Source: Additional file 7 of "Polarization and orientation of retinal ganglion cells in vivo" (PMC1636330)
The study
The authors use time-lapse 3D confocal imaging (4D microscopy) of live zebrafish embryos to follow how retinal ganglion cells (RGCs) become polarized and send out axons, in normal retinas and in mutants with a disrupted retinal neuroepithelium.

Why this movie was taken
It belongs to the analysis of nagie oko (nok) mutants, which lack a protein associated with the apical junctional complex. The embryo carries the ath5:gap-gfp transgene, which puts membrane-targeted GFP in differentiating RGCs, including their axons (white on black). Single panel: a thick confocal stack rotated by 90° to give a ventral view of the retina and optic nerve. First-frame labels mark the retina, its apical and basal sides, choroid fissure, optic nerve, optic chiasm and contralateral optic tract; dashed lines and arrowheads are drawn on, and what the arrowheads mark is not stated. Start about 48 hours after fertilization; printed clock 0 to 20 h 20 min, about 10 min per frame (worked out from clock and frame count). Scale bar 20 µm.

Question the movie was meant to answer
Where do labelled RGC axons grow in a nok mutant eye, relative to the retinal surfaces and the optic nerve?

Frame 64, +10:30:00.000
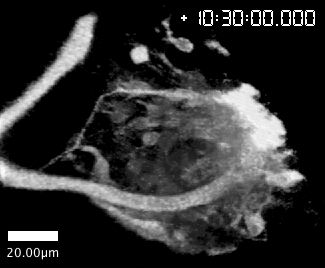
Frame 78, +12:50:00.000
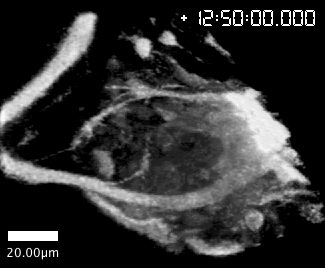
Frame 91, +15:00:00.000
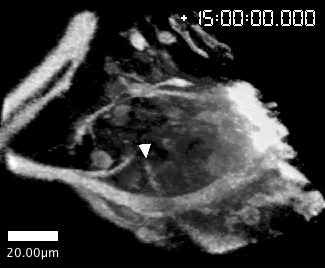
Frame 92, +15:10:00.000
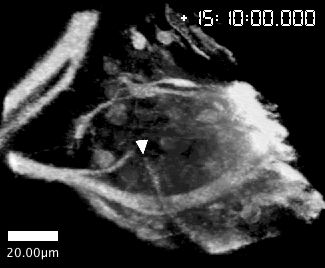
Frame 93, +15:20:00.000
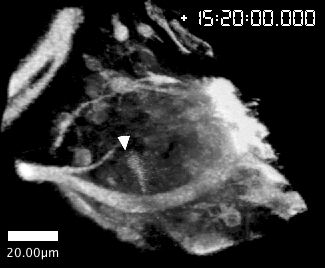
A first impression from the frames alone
A thick group of follower axons stalls within about 10 µm of a nerve that earlier axons reached. Seen: the first bundle meets the nerve by 1:00 and a second shaft by about 5:50-6:10. The later thickening front reaches the kink by 12:00, then splays into loops and lobes and holds nearly the same position until about 15:10, while only a faint thread continues to the nerve. Established: follower axons commonly fasciculate with pioneers and advance more simply than they do. Inference: here followers lose their track at the place where the pioneer link has become very thin. Pioneer deterioration, changed responsiveness of later axons, loss of a cellular substrate or a local repellent could each explain it. An early-only attraction by the nerve is less likely, because other axons still seem to enter the nerve after 12:20.

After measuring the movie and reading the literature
Late retinal axons pause, then appear to connect
In one mutant fish eye, a thick strand of misplaced nerve-cell label stays several micrometres short of the optic nerve for hours, but a thin stalk then joins the two in most later frames, so the pause looks like a slow approach rather than a dead end.

In nagie oko eyes some retinal ganglion cells lie on the wrong side of the retina and send axons over its outer surface to the optic nerve. The first reader proposed that a late, thick group of these axons stalls near a nerve that earlier axons had reached, having lost its track. Single axons cannot be told apart here, depth is projected away, and no other opened movie shows the site, so cause and identity are untested. Everything below concerns one fascicle.

The pause is there. A thickening reaches a kink at about 12:00 and becomes lobed. Straight below it, no continuous link to the nerve is found in any of 32 frames from 70 to 101, and the gap is mostly 8-12 µm until 15:10. An oblique thread, about 15-20 µm long, is the visible connection; it fades from about 40-60 grey levels at 57-64 to 11-29 at 70-80 and then breaks up, control 0. Its fading starts before the thickening arrives.

The outcome lies after the listed range. A link appears in 11 of 12 frames from 102 to 113 and in 6 of 10 from 114 to 123, seen by eye as a stalk. The missing late frames, including 0 at frame 122, speak against a firm join, and overlap in projection remains possible. The same test finds the earlier shaft's contact in 4 of 4 frames at 36-39 and none in 16 at 16-31. The onset at 102-103 matches neither re-centring jump, at 93 and 107. The mass also moved, drawing back until about frame 84 and then advancing, and it ends as a rounded, ring-like body, which fits a labelled cell body at least as well as a tangle of axons.

Slow closing is not special to late axons: the earlier shaft took from about 4:00 to 5:50 over its last stretch (a check and the drawn arrowheads).

The paper already gives the general account. It says apical axons grow slowly and erratically and that many eventually merge with the nerve, citing this movie; Figure 7c shows a loop before onward growth, and Figure 7d shows four fascicles joining the nerve, one much like this strand, by shape only. Figures 8, 9 and 10 add nothing against this. Pioneer dependence is known for normally placed axons and zippering from culture; neither is tested here. What is left is the timing of one pause, of low interest.

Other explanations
1. Followers lose their track because the pioneer link decayed (first reader): about 10%. For: the thread fades as the thickening arrives, and no straight-down link in 32 of 32 frames at 70-101. Against: later link in 17 of 22 frames; fading began before arrival, and could be stretch, focus or axons separating. Severing and birth-dating were not done.
2. The thickening is a cell body or swelling of existing axons, not followers: about 50%, overlapping with the best reading. For: rounding and ring at 117 and 123; an earlier spindle-shaped body on the shaft; the authors suggest that an axon tows its cell body. Against: at 67-73 it is an elongated thickening, as added axons would give.
3. Zippering or tension: about 30%, overlapping, untested. For: the thread-nerve junction shifts left, from about x=70 at frame 44 to about 40 by 56-64 (by eye before 50). No tension measured.
4. Projection, depth or crop, either hiding an earlier contact or faking the later one: about 20%. For: projection, re-centring at 93 and 107, clipped nerve, missing link in 5 late frames. Against: onset at 102-103 matches neither jump.
5. Local repellent or changed responsiveness: no evidence, under 5%.

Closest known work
PMC1636330 (source, opened): nearest. Same fascicles; slow, erratic, looping growth and eventual joining. Left as new: only the timing of one pause, the fading of the thread before it, and the later steeper stalk.
PMC3510048 (rb1/space cadet zebrafish, opened by keyword): early RGC axons pioneer the tract and without them later axons fail to leave the eye. Differs: normally placed axons, pioneers delayed or absent; here earlier axons had arrived.
PMC5478281 (axon zippering, opened by keyword): adhesion against tension zips and unzips cultured mouse olfactory axons. Possible cause of the moving junction; different system.
PMC2562560 (Pittman 2008): could not be opened, known only through PMC3510048.
PMC11182120, PMC4619323: search results only, not opened.

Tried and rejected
Minimum-cost path flips between the oblique thread and the straight gap, so its front distances before frame 93 are not used. First gap script crashed, corrected in a check. Thread tracing to the nerve edge was contaminated by nerve signal (control 37-59) and replaced by column peaks, whose contact column is unreliable once the thread is faint. A check glow values failed for 114-123. A check had stressed favourable late frames; a check counts all of them.

